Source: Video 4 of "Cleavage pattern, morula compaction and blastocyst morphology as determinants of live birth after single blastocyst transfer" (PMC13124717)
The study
A retrospective study from one Swedish fertility clinic. The authors re-examined time-lapse recordings of human embryos made by IVF or ICSI, cultured undisturbed and transferred singly as blastocysts. They scored early cell divisions, morula compaction (whether all cells are incorporated into the compacted mass or at least one is left out) and blastocyst quality, and compared these with clinical outcomes.

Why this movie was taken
It is a clinical recording chosen as an example of one of the scored compaction patterns. One embryo in a culture well (label "Well 2") is filmed in greyscale transmitted light in an EmbryoScope-type incubator (37°C, 6% CO2, 5% O2). There is no fluorescent marker, and no scale bar is visible in the frames supplied. The printed clock runs from 0.4 to 139.3 h over 417 frames, about 20 min per frame on average (the methods state 15 min). Whether this egg had IVF or ICSI is not stated.

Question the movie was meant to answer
How does this embryo develop over the culture period, and does compaction include all of its cells or only some?

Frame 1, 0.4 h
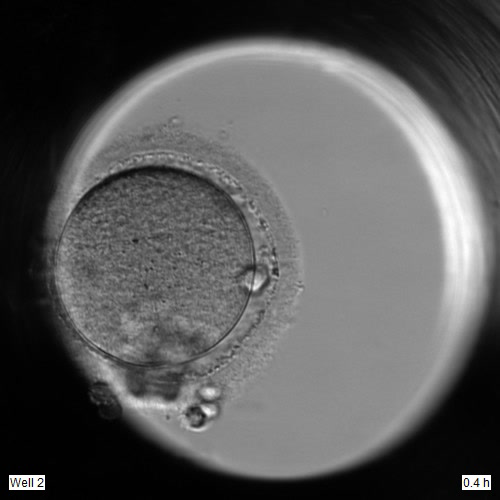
The system is a single human egg at the start of development, still one cell inside its zona pellucida, the glycoprotein coat that will hold the daughter cells together. Its cytoplasm is evenly granular apart from a patchy region near one edge. A small body in the perivitelline space, pressed against the egg surface, is most likely the first polar body, shed when meiosis I ended. Granular material also lines this space, and a few remnant cells, probably from the cumulus, cling outside the zona.

No pronuclei and no clear second polar body are visible, so the frame does not yet show fertilization. That fits an egg only just inseminated, when sperm-triggered calcium oscillations would be driving completion of meiosis II. Nearly bare of cumulus at 0.4 h, it was probably injected (ICSI), though this is a guess.

In human embryos generally, pronuclei form and break down within about a day, then cleavage divides the cytoplasm without growth. The embryonic genome takes over around the 4- to 8-cell stage, and E-cadherin adhesion with actomyosin contractility later compacts the cells into a morula that cavitates into a blastocyst. The movie tests whether every cell joins that compacted mass or some are left out.

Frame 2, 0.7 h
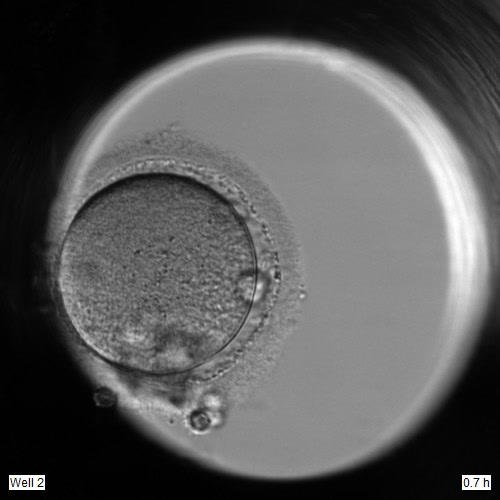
The egg is still one cell and has not visibly progressed. Its outline stays round, the presumed polar body keeps its place against the surface, and no second polar body or pronucleus has appeared. The egg, zona and attached cells shift slightly together, so this is settling or a small focus change. The crisper cytoplasmic grain and softer polar body therefore shouldn't be read as cytoplasmic reorganization.

A stable appearance is expected over about 20 minutes this early. In human eggs generally, the second polar body emerges a few hours after sperm entry, and pronuclei become visible later still. If a sperm is already inside, calcium oscillations are probably releasing the egg from metaphase II by driving cyclin B destruction, which transmitted light cannot show.

The patchy region persists beside the clinging cells, so it may partly be those cells seen out of focus through the egg rather than a true cytoplasmic feature.

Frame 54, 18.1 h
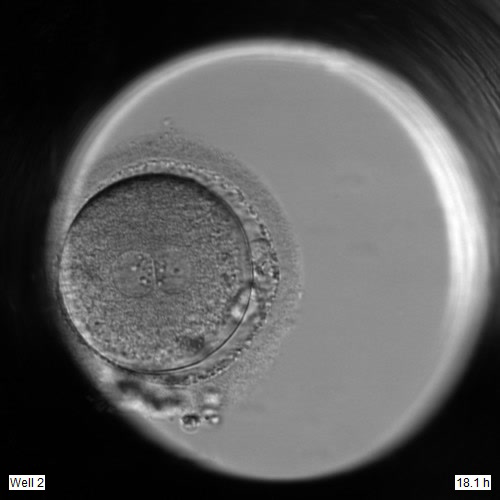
The egg has been fertilized and is now a zygote with two pronuclei, the normal sign of one maternal and one paternal genome. An extra rounded body sits beside the first polar body from about 2.7 h. It is probably the second polar body, marking completion of meiosis II. A faint pronuclear outline may be present by 6.4 h, two are just visible at 6.7 h, and by 8.1 h they lie side by side near the cell centre, with nucleolar precursor bodies showing.

The pronuclei then enlarge without separating, and their nucleolar precursor bodies gather mainly toward the shared interface. In human zygotes generally, microtubules from the sperm-derived centrosome and dynein bring pronuclei together, and nuclear import swells them as DNA replicates. Nucleoli and chromatin clustered at the interface help the parental chromosomes meet on the first spindle. From about 9 h the granules pull back from parts of the cortex, probably as mitochondria and other organelles move inward along microtubules.

Both envelopes remain intact at 18.1 h, so the first mitosis has not begun.

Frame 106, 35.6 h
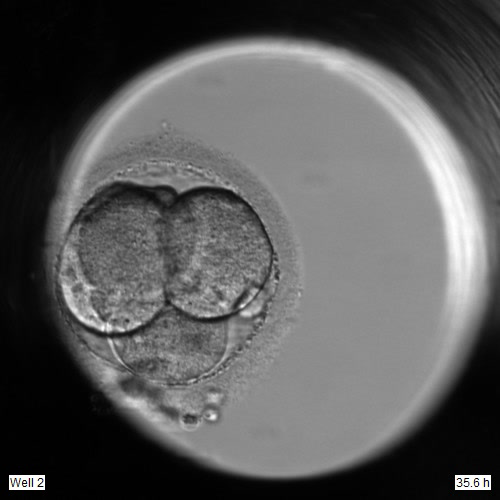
The embryo has completed its first mitosis and gone through a second round, splitting the zygote's stored cytoplasm without growth inside an unchanged zona. The pronuclei fade at about 18.4 h and are gone by 18.8 h. The cell is elongated at 20.2 h and split into two similarly sized daughters by 20.5 h, within one 20-minute step. Underneath, an actomyosin ring probably tightens between the poles of the spindle. The daughters do not settle at once: from about 21 to 22.5 h they fold, ruffle and bulge strongly along their new contact, probably from uneven cortical tension after cytokinesis. By about 23 h they are smooth again, and they stay so through 29.9 h.

One daughter elongates at 30.6 h and three profiles are present at 30.9 h. The other daughter divides by about 31.6 h, again with brief ruffling and perhaps a small fragment between the cells. At 35.6 h three cells are distinct, and an extra contour in the left profile suggests a fourth behind it. The gap of roughly 10 h between divisions leaves time for DNA replication and argues against a direct one-to-three cleavage. The remaining rounded profiles and clefts show the cells have not compacted.

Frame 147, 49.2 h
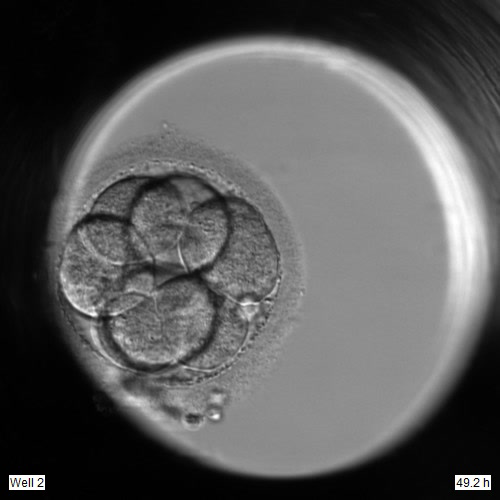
The embryo has gone through most or all of its third round of cleavage, reaching about seven or eight cells, although overlapping outlines prevent an exact count. It stays quiet through 40.2 h, when the earlier suspected fourth cell becomes clearer as a contour emerging behind the upper pair. By 42.6 h the cells have shifted and at least one more profile appears, with nucleus-like spots in some cells marking them as probably in interphase. More, smaller cells are present at 44.6 and 46.9 h, so the divisions are spread over several hours. Sister lineages probably enter mitosis at different times, each spindle halving the inherited cytoplasm while the zona keeps the shifting cells packed.

Small rounded profiles near the centre by 49.2 h could be cytoplasmic fragments or overlapping cell edges. In human embryos generally, major genome activation occurs around this stage, but nothing here reports it. Sharp, rounded borders show that the cells have not compacted, so none can yet be called excluded.

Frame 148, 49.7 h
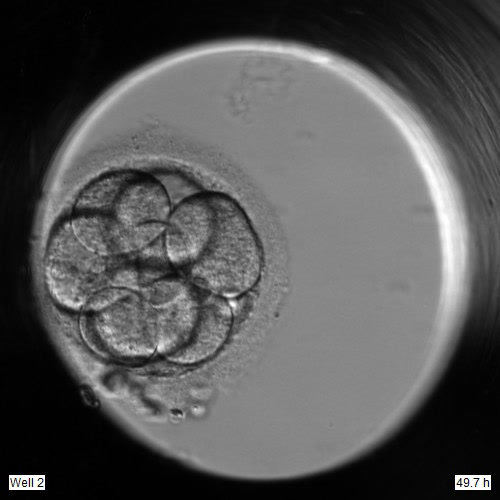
The embryo remains an uncompacted cluster of about seven or eight cells, with no clear new division in this half hour. The whole well, the embryo and the loose material around it are displaced together and the focal plane differs, so the new contours probably reflect dish handling or refocusing, perhaps with a slight roll of the embryo, rather than cells moving themselves.

The new plane helps with cell identity. Two broad, rounded cells now show more clearly behind the large lower one, and the lens-shaped profile beside them looks like the overlap of two cell edges. That weakens the fragment reading for that profile; the other small central profiles remain uncertain.

The cells stay strongly rounded, with open clefts between them, so cortical tension probably still outweighs adhesion at their contacts. In human embryos generally, compaction comes later, when actomyosin tension rises at the outer surfaces and E-cadherin contacts spread. No cell can yet be judged included or excluded.

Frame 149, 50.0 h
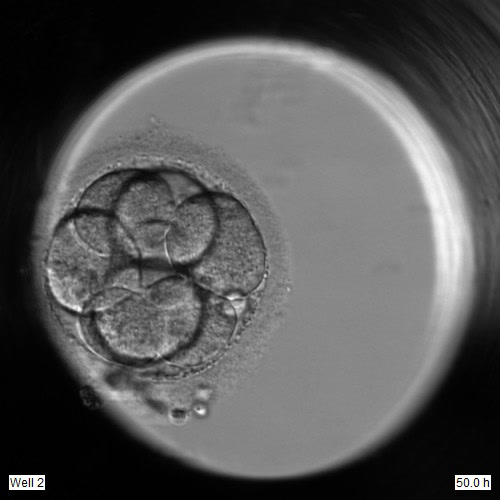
The embryo is still an uncompacted cluster of about eight cells, and no cell divides in these 20 minutes. The same large profiles keep their neighbours and rough sizes, with no new furrow, and their borders remain strongly rounded with a dark cleft at the centre. The thicker cell edges and the sharper granular layer lining the zona come from another change of focus, so they should not be read as cells tightening or secreting material.

The new plane supports the overlap reading of the small central profiles: several now join into long, continuous arcs belonging to the upper and lower cells, which makes abundant fragmentation less likely, although a few small fragments can't be excluded.

A quiet stretch fits cells between divisions, probably replicating DNA, though transmitted light does not report cell-cycle phase. Contacts between cells have not visibly widened, so adhesion is probably still too weak relative to cortical tension to flatten them, and inclusion or exclusion remains undecided.

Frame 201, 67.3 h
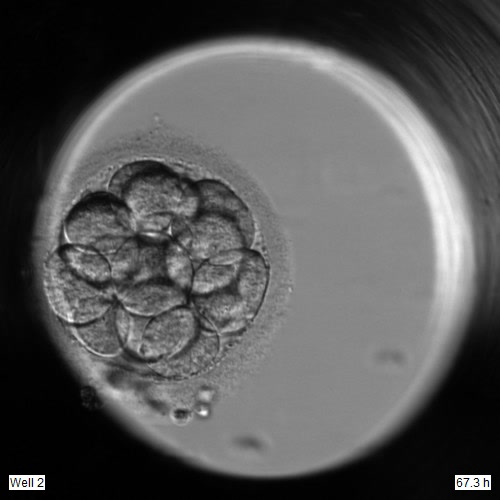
The embryo has completed most of a fourth round of cleavage, going from about eight cells to roughly 14 to 16, though overlapping outlines blur the count. Its cells keep their shapes and neighbours through about 60.3 h, so the quiet stretch was a long interphase. The third round began at about 41.6 h and the fourth begins at about 60.6 h, a gap of 19 h against 10 to 11 h between earlier rounds. In human embryos generally, this stage includes major genome activation, which may contribute to the slower cycle.

Division then comes in a fast, staggered burst of about 3 h. By 61.7 h the large right-hand cell has become two and the upper cells are rearranging, while the big left and lower cells remain whole; the left one divides by 62.3 h and the lower one by 63.6 h. Cells now overlap the former central cleft, though one focal plane cannot show whether any are truly internal.

By 67.3 h the daughters are settling together, but their outer surface is still scalloped and individual borders are sharp. Smaller cells make closer packing easier, yet adhesion has not visibly flattened them into a compacted mass, so inclusion or exclusion remains undecided.

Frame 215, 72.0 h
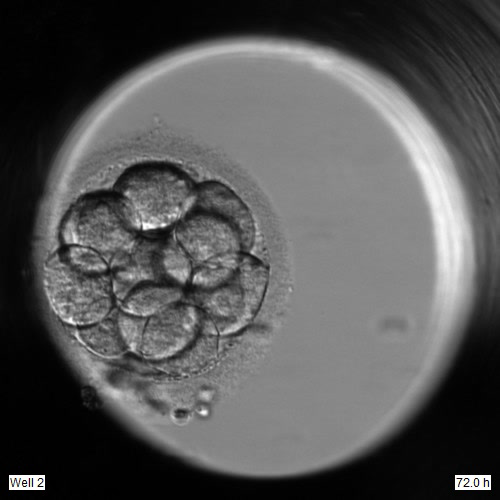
The embryo is in another lull, with about 14 to 16 cells still uncompacted. No new furrow or daughter pair is clear in these 4.7 h, which fits interphase after the fourth-round burst.

What changes is packing, gradually and mostly after about 69 h. At the top, the cell in front and the one partly hidden behind it come to share almost one broad outline, and the small overlapping profiles beneath them disappear. These cells are probably sliding into line along the viewing axis, although a single plane cannot rule out altered contacts; true fusion would be a much less likely reading. In the upper-left group, the opposite happens, as a nested contour becomes clearer. Loosely adherent cells can probably still shift this way as cortical tension and the confining zona nudge them.

The outer surface remains scalloped, with sharp borders and a dark central cleft, so contacts have not spread generally. Every cell still looks rounded, so none can be called excluded.

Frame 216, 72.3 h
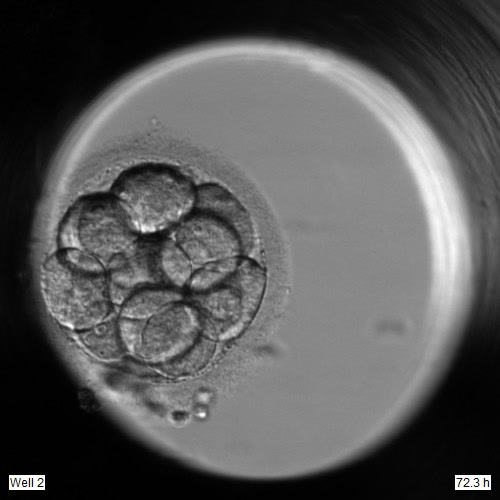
The embryo remains an uncompacted cluster of about 14 to 16 cells, and none visibly divides in these 20 minutes. The well and loose material shift along with the embryo and the focal plane differs, so most contour changes probably come from handling or refocusing, perhaps with a slight roll, rather than from cells moving themselves.

The new view helps separate individual cells. Below the central cleft, the lens-shaped profile now joins the lower cell's left border in one broad, rounded outline, so it is probably where two cells overlap in depth rather than a small separate cell or fragment. Profiles therefore overstate the number of cells, and the count stays approximate.

The outer surface is still scalloped and the borders are sharp, so cortical tension probably still rounds the cells more than adhesion spreads their contacts. An apparently closer fit in this plane is not evidence of compaction, and no cell can yet be called excluded.

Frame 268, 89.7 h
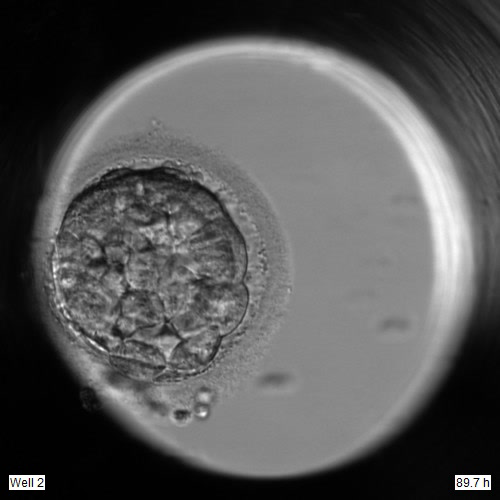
The embryo has compacted into a morula, and most of its cells, possibly all, have joined the mass. Through 75.3 h the cells are still rounded. From about 76 to 78 h the central contacts broaden and blur. The cells then round up again and several probably divide, so that by 81.0 h borders are clear, the surface is lumpy and profiles are smaller. The decisive change comes between about 81.6 and 84.0 h: borders fade, the outline smooths and space opens under the zona. Actomyosin tension at outer surfaces probably now outweighs tension at E-cadherin contacts, drawing neighbours together.

One cell at the lower-right edge keeps a curved, bulging outer face with a notch at its border through 89.7 h. It broadens against the mass and does not pinch away, so it looks like an outer cell of the morula, although its inclusion is the least certain. Tiny bodies outside the mass look more like polar bodies or fragments than excluded cells; one is squeezed into a wedge between this cell and its neighbours by about 87.7 h.

By 89.7 h borders return, some radially arranged, with angular gaps near the lower margin. These may be early fluid pockets before cavitation or local loosening. The distinct cells there keep complete inclusion uncertain.

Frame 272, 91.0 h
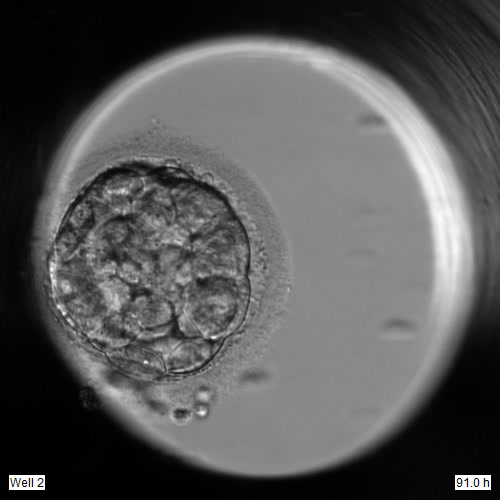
The morula is probably beginning to cavitate, with fluid collecting in several pockets rather than one blastocoel. A clear angular space opens among the left-central cells by 90.0 h and lasts to 91.0 h. The lower-margin gap also persists, bounded on its outer side by two lens-shaped cells that meet at the embryo surface. The lower-right cell becomes rounder and more sharply outlined, while the notches beside it grow shallower and the outer surface presses closer to the zona.

In mammalian embryos generally, tight junctions seal the outer cells and their Na+/K+-ATPase drives water inward, forcing contacts apart into small pockets that later merge. That fits here, although loosening before division could also separate cells. A curved border sharpening at upper left could be a pocket wall or a cell edge.

The lasting gaps favour fluid over transient loosening, and the two lower cells look more like outer-layer cells than excluded ones, but their inclusion remains uncertain.

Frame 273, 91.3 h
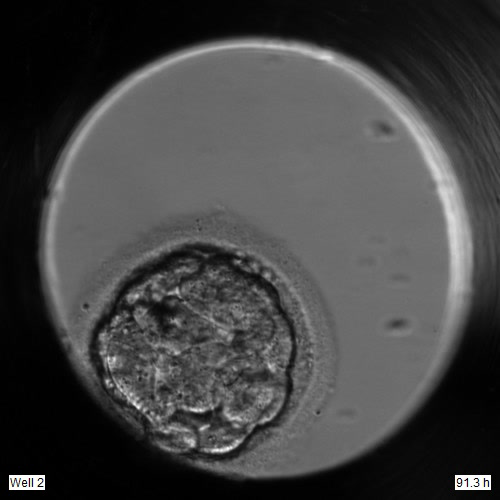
The embryo is still a compacted morula that is probably beginning to cavitate, with no clear division or new merging of spaces in these 20 minutes. It has slid along the well with its zona, and the focal plane differs, so the lumpier outline and long straight border between two upper cells probably reflect the new view rather than sudden loosening or contact growth.

The two lens-shaped cells still meet at the lower surface, below a dark gap and beside the lower-right cell, so the embryo has kept much of its orientation. Seeing that gap in another plane supports a real space between cells, probably fluid, though not yet a sealed cavity. The left-central space cannot be followed, and a dark area at upper left need not be the same pocket. Whether the lower pair is fully incorporated stays unresolved.

The remnant cells that lay beside the zona are no longer visible. The embryo now lies over the place where they sat, so this view cannot show whether they stayed behind or moved with it.

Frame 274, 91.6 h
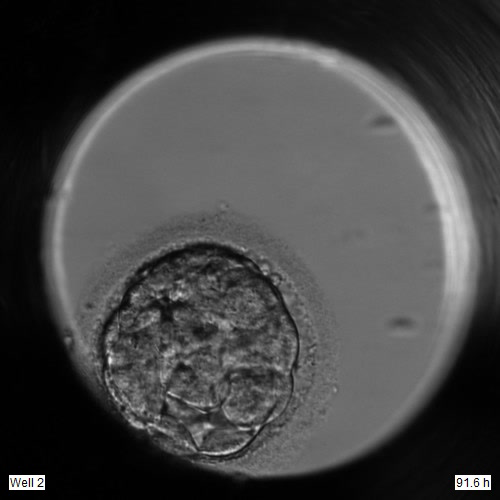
The embryo remains a compacted morula that is probably in early cavitation, with no clear division in these 20 minutes. The well rim and loose particles shift and blur differently, so the smoother embryo outline and suddenly crisp inner borders mostly reflect another focal plane, not cells spreading or fluid arriving this fast.

The new plane makes the lower gap easier to interpret. It reaches between rounded inner cell faces and two flattened cells that still meet at the surface, and its angular, smooth-walled shape fits fluid prying contacts apart. The dark space at upper left appears in both planes, now branching between neighbouring cells, which suggests a second pocket. Nothing shows that the two connect.

The lower-right cell is strongly rounded, yet a thin outer contour seems to pass around part of it. It may therefore lie beneath a flattened outer cell, which would weaken the case for exclusion, although overlap in depth could look the same. Complete inclusion remains unproven.

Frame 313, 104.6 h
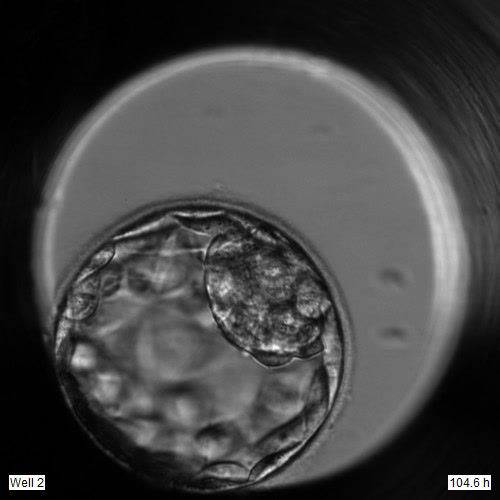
The embryo has cavitated into an expanded blastocyst, with a compact inner cell mass on one side of a large fluid-filled blastocoel and a thin trophectoderm around both. A lower cavity opens between about 92.6 and 93.3 h and an upper-left one by 96.0 h, confirming that the earlier gaps were probably fluid. As the first cavity opens, one and then two lens-shaped lobes swell outward on the flank beside it, with a clear border between them and the mass. They flatten into the outer layer from about 94 h. An outer cell dividing and respreading is the likeliest reading, though a cell late to join the epithelium could look the same.

A tapering bridge of cells joins the mass to the far wall; it thins to a strand by 100.3 h and is gone from this plane by 102.6 h as the spaces appear to become one. The mass then rounds up, probably through cell adhesion and loss of these tethers, though a fine strand persists near the top.

Embryo diameter grows about 1.5-fold, roughly tripling volume if it is spherical, while the zona thins. Ion-driven water entry behind tight junctions probably supplies this pressure, stretching outer cells flat.

The two lower cells probably joined the trophectoderm, and no excluded cell is evident under the zona. This favours full compaction, although out-of-plane cells could be missed.

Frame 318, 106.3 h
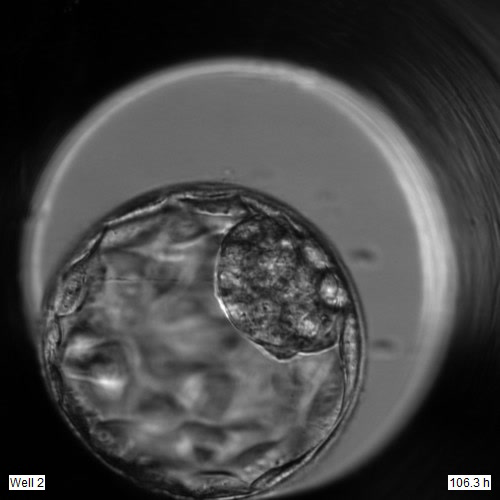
The blastocyst is still expanding, and its trophectoderm is acting as a sealed, pumping epithelium. Its diameter grows by about 9% in 1.7 h, so its volume rises by roughly 30% if it is spherical, with no collapse. The zona thins further, and the bulging cells in the wall opposite the inner cell mass flatten. Na+/K+-ATPase-driven salt and water entry is probably still outpacing leakage, so the wall stretches, though cell division may add area too.

The inner cell mass keeps a similar size, a smooth edge and its broad attachment to one wall, so most growth goes into the blastocoel. Its cells probably hold together by adhesion. A hair-thin strand spans the cavity from the mass to the far wall from about 105.3 h. It could be the earlier tether drawn finer or another entering focus, so detachment is not complete.

A rounded cell on the zona side of the mass becomes more distinct. It might be preparing to divide, but a focus change could explain it. No excluded cell is evident.

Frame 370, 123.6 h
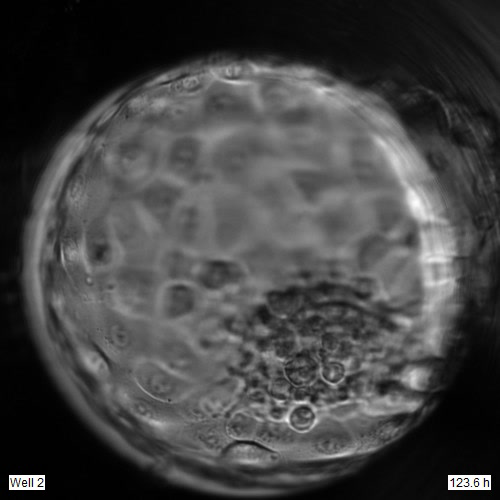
The blastocyst has collapsed, refilled and squeezed out through its zona. By 109.3 h it has rolled, turning the inner cell mass face-on, and it then widens slowly through 118.3 h. Its wall becomes lined with more, smaller cells, some rounded, so trophectoderm division is probably adding surface while pumping maintains pressure.

It then shrinks abruptly, starting by 118.6 h and reaching its smallest size near 119.0 h. Diameter falls about 30%, so roughly two-thirds of the volume is lost if it is spherical. A junctional leak probably let blastocoel fluid out, and the trophectoderm recoiled into thick, scalloped cells. The retracting embryo leaves the thin, stretched zona standing as a wide ring. Part of that ring looks frayed or interrupted at 119.0 to 119.3 h, probably a breach. A few rounded bodies, mostly smaller than trophectoderm cells, lie on the embryo surface inside the ring and could be polar bodies, fragments, or cells extruded or left out earlier.

Refilling takes little more than an hour. From 120.3 h the wall bulges out on the side of the frayed zona, and at 121.0 to 122.6 h a constriction divides the embryo into two lobes, with the inner cell mass in the emerging one. By 123.6 h it is one broad vesicle nearly filling the well. The inner cell mass now has looser edges and distinct round cells, which could be dividing, dying or stretched apart.

A cell cluster lies clearly outside the standing zona, so it is probably cumulus rather than cells left out of compaction.

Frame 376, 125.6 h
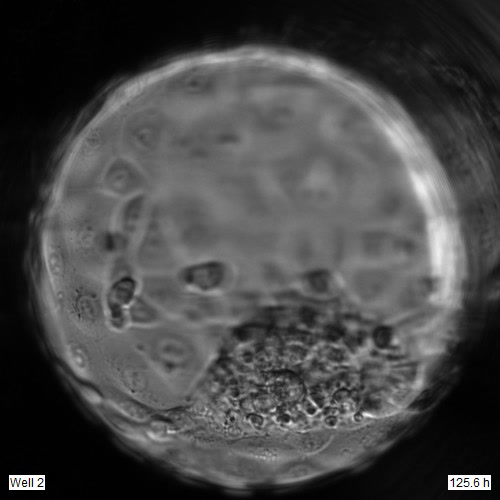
The blastocyst is holding its fluid pressure rather than growing much: it stays broad and rounded for 2 h without collapsing, so trophectoderm pumping probably roughly balances leakage. The constriction between its two lobes does not return, and the smooth band outside the wall, away from the inner cell mass, disappears from view by 124.6 h. The embryo is probably slipping out of the last of its zona, though a roll or focus change could also hide the band.

The flat trophectoderm cells, with visible nuclei, are still renewing the sheet. At 124.6 h a rounded cell pair stands out in the wall, then is replaced by flatter profiles by 125.0 h, probably a division followed by respreading. Two other rounded, lobed bodies persist longer and could be delayed mitoses, or cells dying or leaving the epithelium.

The inner cell mass now looks like a more sharply bounded mound, arguing against general separation. Its many small rounded profiles could be cells, blebs or debris from some cell death.

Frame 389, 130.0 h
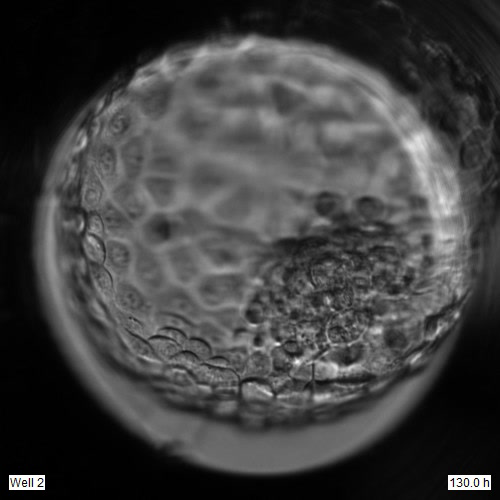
The blastocyst has collapsed a second time and is now refilling. It stays fully distended through 127.3 h, but 20 minutes later, at 127.6 h, it has pulled away from much of the well wall. Its diameter has dropped by about 30%, roughly a two-thirds loss of volume if spherical, though the well makes this approximate. A breach in tight junctions probably let blastocoel fluid escape, perhaps where pressure or a dividing cell strained the seal, and elastic, actomyosin-tensed trophectoderm recoiled. Its cells become thicker, scalloped and tightly packed.

Recovery is slower: diameter regains about 25% by 130.0 h and the cells flatten again, so the epithelium has probably resealed and resumed ion-driven water entry. The inner cell mass stays attached throughout, drawing into a compact mound at collapse and then spreading, so its apparent loosening partly reflects mechanical stretch.

No zona surrounds the retracted trophectoderm. Instead, a faint, still, curved shell with a finely mottled interior lies in the part of the well the embryo vacated, probably the empty zona, so hatching looks complete. Crumpled, cell-bearing material beyond the well rim, on the side where the embryo had bulged out, is probably trophectoderm that spilled over the edge, although its identity is uncertain.

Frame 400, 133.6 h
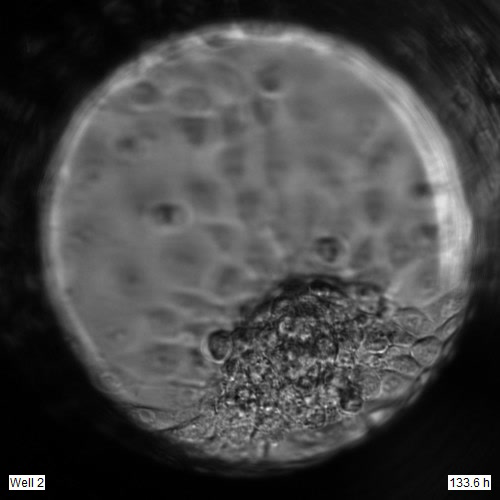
The blastocyst has refilled after its collapse. Most of the recovery comes by 132.0 h, when the trophectoderm again reaches the well wall; growth then slows. Diameter rises roughly 10 to 15% overall, so volume grows about 1.3- to 1.5-fold if spherical. Tight junctions have probably resealed, letting ion pumping draw water in faster than it leaks, until stretched cells and the well resist further expansion. The scalloped trophectoderm flattens to a thin wall, with widely spaced nucleus-like spots, showing that its thickening was reversible.

The inner cell mass stays attached as the wall moves outward, remaining a dense mound while cells beside it stretch into elongated profiles. A round body above the mound and another in the trophectoderm persist for over 3 h, too long for ordinary mitosis, so they are more likely dying, extruded or arrested cells. Small bright bodies within the mass from about 132.3 h could be debris from cell death, though focus may contribute.

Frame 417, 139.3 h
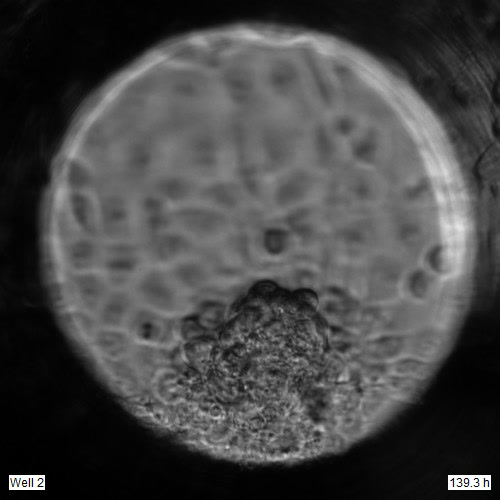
The blastocyst stays fully inflated to the end of the recording, so its trophectoderm seal and ion-driven water entry probably still balance leakage. There is no further collapse, and the well leaves little room for growth. The inner cell mass and the round body above it drift together around the wall, which fits the whole embryo slowly rolling.

The inner cell mass gathers into a rounder, more sharply edged dome, clearest by 138.3 h, with a few rounded cells on its cavity-facing surface. Cell adhesion and cortical tension probably draw it together, though rolling and focus also alter its profile. In human embryos generally, epiblast and hypoblast separate around this stage, but nothing here identifies either.

The body above the mound has now persisted about 9 h, strengthening the dying or arrested reading. A rounded pair newly seen in the trophectoderm at 139.3 h may be a division, but has no follow-up.

No full-sized excluded cell has become evident, so the movie favours full compaction without proving it.

